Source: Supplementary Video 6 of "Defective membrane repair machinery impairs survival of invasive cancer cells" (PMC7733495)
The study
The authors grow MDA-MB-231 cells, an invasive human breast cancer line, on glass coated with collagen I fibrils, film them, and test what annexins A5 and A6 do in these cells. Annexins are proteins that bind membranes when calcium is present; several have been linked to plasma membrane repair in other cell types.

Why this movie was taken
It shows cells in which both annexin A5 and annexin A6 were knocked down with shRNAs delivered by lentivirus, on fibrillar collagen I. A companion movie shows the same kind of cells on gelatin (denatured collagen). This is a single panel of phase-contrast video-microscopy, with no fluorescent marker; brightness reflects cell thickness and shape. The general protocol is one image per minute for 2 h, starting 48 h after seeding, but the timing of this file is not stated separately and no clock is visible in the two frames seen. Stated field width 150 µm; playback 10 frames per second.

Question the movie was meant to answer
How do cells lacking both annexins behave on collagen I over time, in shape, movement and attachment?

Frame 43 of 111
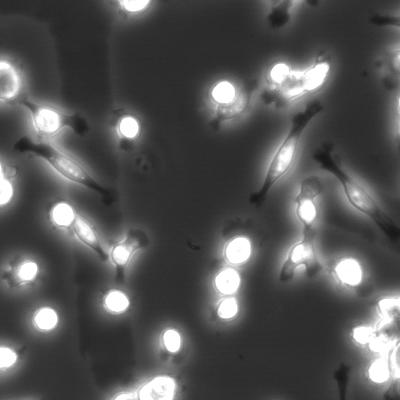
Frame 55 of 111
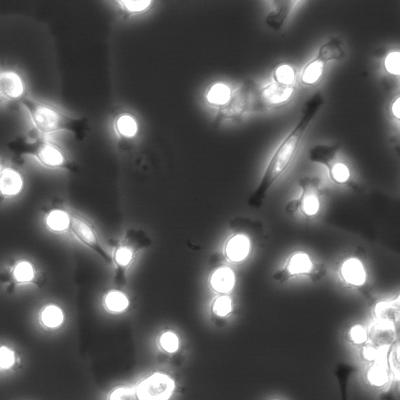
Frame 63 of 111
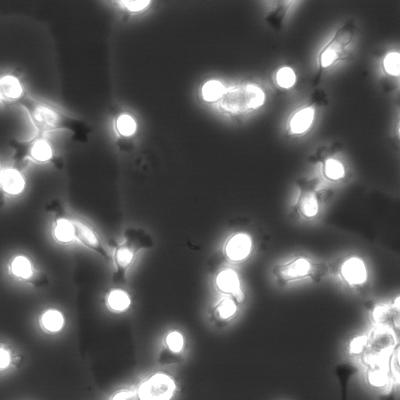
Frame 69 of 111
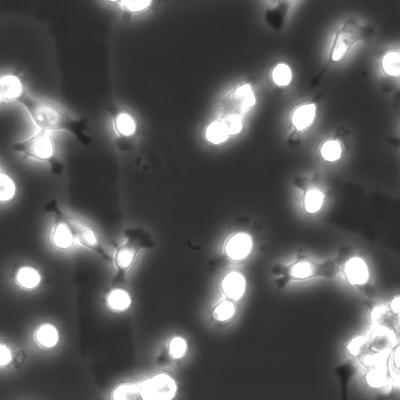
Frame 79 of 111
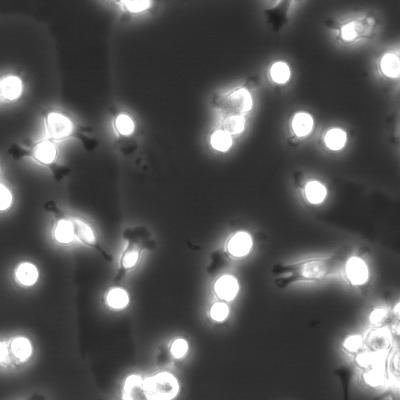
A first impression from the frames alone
Feet turn from flat and phase-dark into pale, sharply outlined loops, and some turn dark again. The same change recurs in different cells: a dark flat foot is replaced by a pale lobe or ring with a thin rim. In two cells it is followed by a flat dark foot (frames 41 to about 50, and 93-94 to about 100). This could be a membrane blister lifting off the cortex or substrate during foot failure, then being re-invaded by actin and re-adhering. A ruffle, a macropinosome or a thickened retracting lamella would look similar. Annexin A6 is known to bind membrane and link to the cortex, so locally weak membrane-cortex attachment is a plausible guess, and it would be an adhesion-zone defect without rupture.

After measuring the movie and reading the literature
Pale foot loops: similar in a few untreated cells
In two annexin-depleted cancer cells a flat dark foot clearly gave way to a pale lobe with a thin dark outline, but a broadly similar change was measured in one untreated cell and seen by eye in another, so nothing here shows that annexin loss causes it.

Three tests the claim needs could not be run: labelled membrane, actin or adhesions; a scrambled-shRNA movie on collagen; and a rate comparison (the ring detector was non-specific). The cause of the loops is therefore untested.

The first reader saw flat dark feet become pale, sharply outlined loops and sometimes turn dark again, and suggested membrane blisters at weakly attached feet. The pale stage is measurable in 2 of the 5 examples. In the lower right-column cell the foot (70 grey, frame 91) gives way to a round lobe about 12 pixels wide at frames 93-95, interior 118-145, rim 74-84. Part of this contrast is halo, and a halo-referenced profile with a poor reference did not show paling at frame 94. In the recoiled spindle the foot pales over about seven frames after recoil between frames 37 and 38. The other three are small, mostly one-frame rings or notches, judged by eye.

The return to dark is described wrongly in both cells. In the lower cell the bright lobe persists at frames 96-98 while a dark lamella spreads outside its rim; in the spindle the sector is still pale at frame 50 and the new foot appears on another side.

Untreated cells show a similar change, in small numbers. One measured cell in Video 2, off collagen, goes from a dark foot (83 grey) to a loop (interior 91-96, rim 78-86, frames 22-46) and back to a mostly flat dark foot at 54-62. By eye, two cells in Video 1 on collagen show pale lobes with dark rims, one after a dark foot. The untreated loop is broader and slower and its interior stays darker than its surroundings, so it may not be the same structure. The gelatin knockdown movie could not be used.

The best reading is ordinary foot remodelling with a halo contribution, about 70% likely. Bleb, ruffle and thickened lamella cannot be separated. An annexin-specific detachment of membrane from cortex is unsupported, though a difference in rate or shape is not excluded.

In the passages, Figs 1, 2, 8, 9 and 10 and Supplementary Information 1, the paper reports rounding, failed resealing and calcium oscillations, not loops. Supplementary Information 2 and Figs 3-7 were not opened. The nearest paper opened, PMC4773234, describes blebs combined with lamellipodia in untreated mesenchymal precursors. Little is left as new.

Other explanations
Membrane blister from a cortex weakened by annexin A6 loss. For: round outline with sharp rim in 1 cell (frames 93-97), rounder and briefer than the untreated loop. Against: a similar change in 1 measured untreated cell; no label; no rate comparison. About 7%.
Phase halo alone. For: saturated bodies beside both main cases; the halo-referenced profile of the lower cell shows no paling at frame 94. Against: the lobe has a dark rim on its outer side about 10 grey levels below its surroundings, and the line profile at x 294-296 rises from 88-94 to 108-118 between frames 91 and 94 while the body shrinks and hardly moves. About 10% as the whole cause; very likely contributes.
Macropinosome or ruffle cup. For: small one-frame rings at 66, 77 and 79. Against: the frame 93-97 lobe is at the cell edge, not an internal vacuole. About 8% for the main cases.
Injury bleb from an unrepaired tear. For: the paper reports failed resealing in these cells. Against: no calcium signal in this movie, and 1 cell spreads a new foot within about 5 frames. About 5%.

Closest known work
Nearest paper opened: PMC4773234 (passages read). Untreated mesenchymal precursors in phase contrast show combined lamellipodia and blebs at the leading edge, with blebs expanding and retracting within about 60 s. Same: lobes alternating with flat lamellae in adherent cells without annexin loss. Differs: cell type, 5 s imaging, actin and ERM staining, leading edge rather than a failing foot. What is left as new: only that such lobes appear at failing feet of 2 annexin-depleted cells, with no demonstrated link to annexins.
PMC2994655: opened, but only an irrelevant hit returned; abstract on membrane-cortex attachment and protrusion type in zebrafish.
Listings only, not opened: PMC3989058 (review of blebs); PMC4072770 (Arp2/3 inhibition reduces cytoskeleton-membrane coupling); PMC5696365 (annexin A4/A6 in hole closure).
The limited searches returned no paper linking annexin A6 loss to blistering at adhesion sites.

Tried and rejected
Ring detector: it scored the two main loops above their own before-windows (6.4 against 3.1; 10.4 against 3.0) and the untreated Video 2 foot likewise (6.6 against 1.9), but gave hundreds of hits on gaps, nuclei and a scale-bar caption, scored the Video 1 loop seen by eye at only 3.4, and stopped partway through Video 1. It is not specific, so its event counts are discarded and say nothing about rates. My window for the frame 79 toe was misplaced (score 0.3). An earlier version timed out. The halo-referenced profile of the lower cell used a poor reference and did not show paling at frame 94; it is reported as a measurement against. The stated 150 µm width would make rounded cells only about 7 µm across, so sizes are in pixels; the frame interval is unverified.

